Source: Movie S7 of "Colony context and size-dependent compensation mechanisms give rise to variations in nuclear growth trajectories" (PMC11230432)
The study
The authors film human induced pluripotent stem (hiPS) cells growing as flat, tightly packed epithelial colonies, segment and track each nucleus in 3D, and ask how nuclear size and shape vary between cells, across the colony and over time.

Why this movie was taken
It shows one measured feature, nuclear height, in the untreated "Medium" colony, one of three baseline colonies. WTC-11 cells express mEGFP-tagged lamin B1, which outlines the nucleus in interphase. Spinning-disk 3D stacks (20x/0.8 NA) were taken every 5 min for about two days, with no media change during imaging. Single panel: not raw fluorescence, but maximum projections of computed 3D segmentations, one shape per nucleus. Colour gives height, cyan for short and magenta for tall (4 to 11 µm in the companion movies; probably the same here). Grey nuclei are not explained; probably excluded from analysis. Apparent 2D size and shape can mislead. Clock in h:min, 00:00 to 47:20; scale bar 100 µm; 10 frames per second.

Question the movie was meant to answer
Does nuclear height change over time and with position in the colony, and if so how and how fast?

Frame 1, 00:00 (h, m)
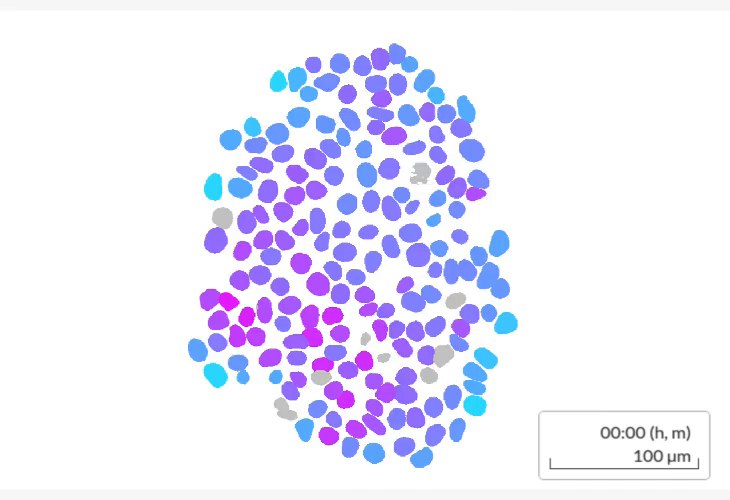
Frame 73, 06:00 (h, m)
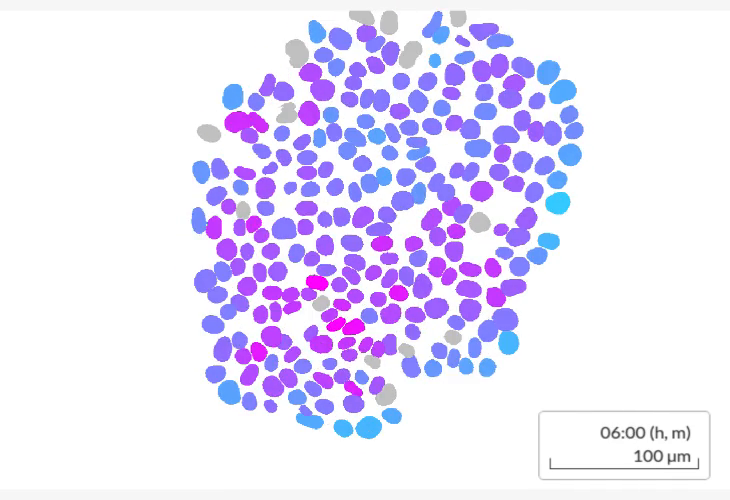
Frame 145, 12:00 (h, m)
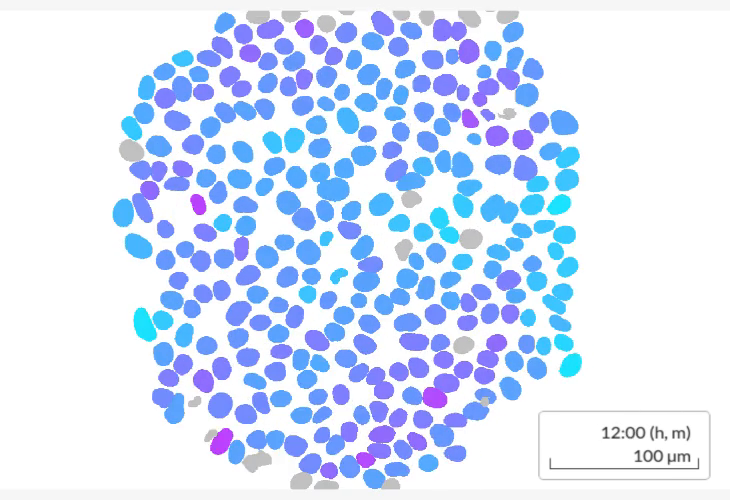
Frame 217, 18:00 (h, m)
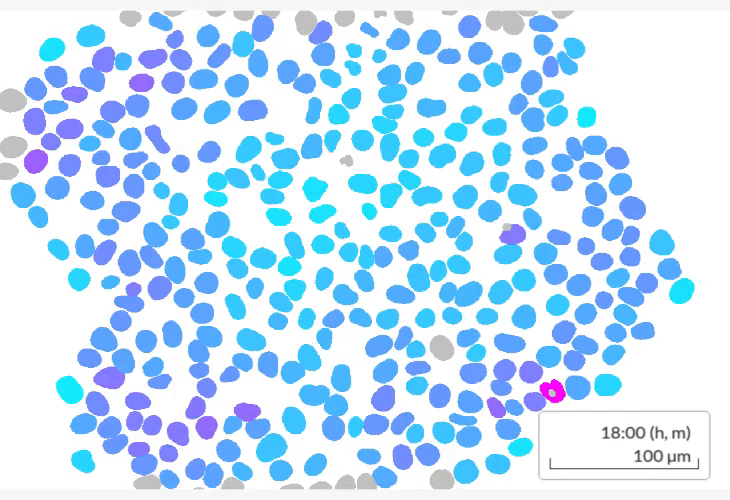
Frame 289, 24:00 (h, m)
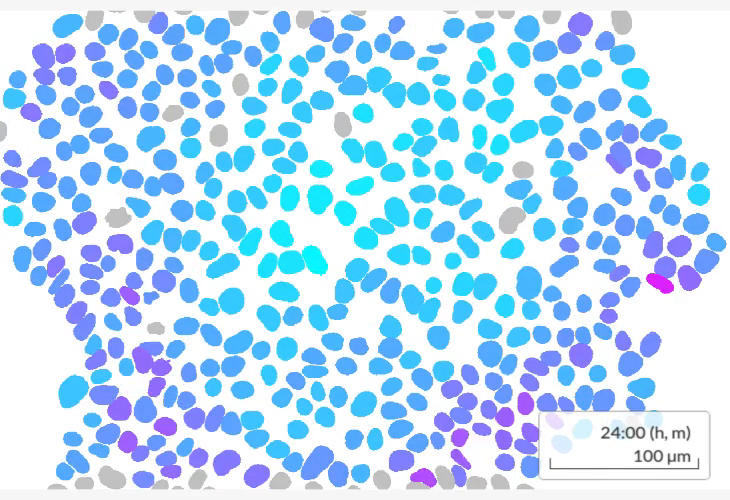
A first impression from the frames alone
Each division sends a brief, short-range height pulse through its neighbours. Seen: nuclei lining mitotic gaps grow taller and then lower as daughters appear. My earlier pooled measurement over 113 division-like events gave a rise of about 0.5 µm relative to farther nuclei, a peak 15-25 min after the parent outline was last seen and recovery by about 45 min; random sites showed nothing. The exceptional long mitosis held its neighbours up for longer, so the pulse seems to follow mitotic duration. Known: rounding mitotic cells can deform adjacent epithelial cells. Inference: the nucleus acts as a passive local pressure gauge, so single-nucleus height would carry a mechanical record of nearby divisions and add noise to any size or shape analysis. The micrometre values depend on the 4-11 µm scale assumed from the companion movies.

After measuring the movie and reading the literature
Nuclei near dividing cells briefly grow taller
In three stem-cell colonies, nuclei within about 30 µm of a dividing cell were on average measured as 0.2-0.4 µm taller while the division lasted, with almost no change in volume, and then returned to normal within about an hour.

In a packed hiPS epithelium a cell entering mitosis dissolves its lamina, rounds up and reappears as two daughters about 25 minutes later. Do the nuclei around it respond? On average, yes; why is untested, since the movies contain no perturbation, membrane marker or side view.

I re-tracked the Medium colony and found 241 divisions. Relative to nuclei 45-70 µm away, nuclei within 20 µm rise from about the moment the parent outline is lost, peak at +0.44 µm near 20 min and return by about 45 min. The rise fades by about 32 µm. Small (208 divisions) and Large (259) repeat it, +0.37 and +0.35 µm, and random sites show nothing. Only 75-81% of events are positive, against 49-56% at random, so 'each division' is too strong.

The pulse lasts longer around longer mitoses in Medium and Large, less clearly in Small. In Medium, height rises 4-6% while volume changes by at most 1% and projected area falls 2-3%. The main artefact would be lamin haze from the mitotic cell added to neighbouring outlines. Haze reaches background by about 18 µm, but nuclei whose nearest edge lies 18-23 µm away still rise 2.25 +/- 0.46%. Haze cannot explain the whole effect; it may inflate the closest nuclei.

Several results count against the proposed outward squeeze. Neighbours were pushed outward at 15-20 µm in Small only, and moved inward in Large; at 20-30 µm they sat inward of controls in all three. Radial thinning was not detectable. Tilt, pull or inward crowding remain open. Specificity is also imperfect: sites where a tracked nucleus simply vanished gave smaller rises, but not zero, in Small and Large (+0.27 and +0.17 µm). They include deaths and missed divisions.

The first reader's showcase cases are weak: one contains debris, the other several mitoses at once.

The source paper treats height as a days-scale feature, shows crowding makes nuclei taller at fixed volume, and only speculates about mitotic events. The nearest outside paper opened, PMC4696517, states that rounding MDCK cells deform adjacent cells. The neighbour nuclear pulse, with size, range and duration, is what is left as new: a new case of a known kind, useful as a minutes-scale component of nuclear height. Raw z-stacks with a membrane marker would separate squeeze from pull.

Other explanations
1. Lamin haze from the mitotic cell read as a false cap on neighbours (about 0.1 for the whole effect). For: haze is strong to about 12 µm and visible to 15-18 µm, so nuclei with edge gaps below about 15 µm (the largest rises, 5.0-6.8%) may be partly inflated. Against: their volume gain is 0.1-1.3% (not significant), and the rise persists beyond the haze.
2. Tilt, or upward or inward pull through junctions, instead of outward pressure (about 0.35 as mechanism). For: inconsistent outward shift, inward drift at 20-30 µm, area loss smaller than the height gain. Against: no z view; immediate neighbours in Small moved outward.
3. Segmentation dropout. Medium: reappearing single nuclei +0.08 +/- 0.08 and vanished tracks +0.09 +/- 0.06 µm, against +0.40. But it counts somewhat against specificity that vanished tracks give +0.27 +/- 0.07 in Small and +0.17 +/- 0.05 in Large, and reappearing ones +0.20 +/- 0.05 in Large. These classes contain deaths and missed divisions and some last longer; not separated.
4. Slow crowding or drift: excluded by far-ring referencing and random sites.
5. The named 33:50-35:35 'long mitosis': as best identified, daughters at about frame 412, then debris and grey nuclei at 417-427. Confounded; not evidence.

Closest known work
PMC11230432 (source, opened): same cells; crowding makes nuclei taller at fixed volume; mitosis as a density change is speculated. Not division-aligned.
PMC4696517 (opened by keyword; nearest outside paper): states from confocal images that mitotic MDCK cells round, increase in height and mechanically deform adjacent cells. Same event; in the passages read it does not measure neighbours' nuclei, distance or time course.
PMC12324399 (opened by keyword): in intestinal organoids and a vertex model the mitotic cell withdraws basally, neighbours rearrange, and daughters reinsert. Fits inward movement; contacts, not nuclear height.
PMC7539203, PMC10104879, PMC6023609 (abstract openings only): rounding deforms surrounding tissue; mitotic cells reduce matrix adhesion; mitotic/interphase height difference matters.
What is left as new: the size (0.2-0.4 µm), reach (about 30 µm), duration and near-constant volume of the neighbour nuclear response, pooled over 708 divisions. Six title/abstract searches found no such measurement; that is limited.

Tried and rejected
Consistent outward displacement and radial flattening: not found. Nuclei under 12 µm: only 9 in Medium. Area at random sites at 12-20 µm corrupted by outliers, SE about 10%. First haze test failed by code error, then was run. Restricting to nuclei touching no other outline left 20 and 64 nuclei: height +4.7 +/- 2.4% and +5.3 +/- 1.5%, volume +0.5 +/- 1.8% and -0.3 +/- 1.1%; same direction, weak at under 20 µm. The 33:50-35:35 case rejected as confounded. The 43:50-44:25 patch holds several mitoses at once, so it is not a clean single case.

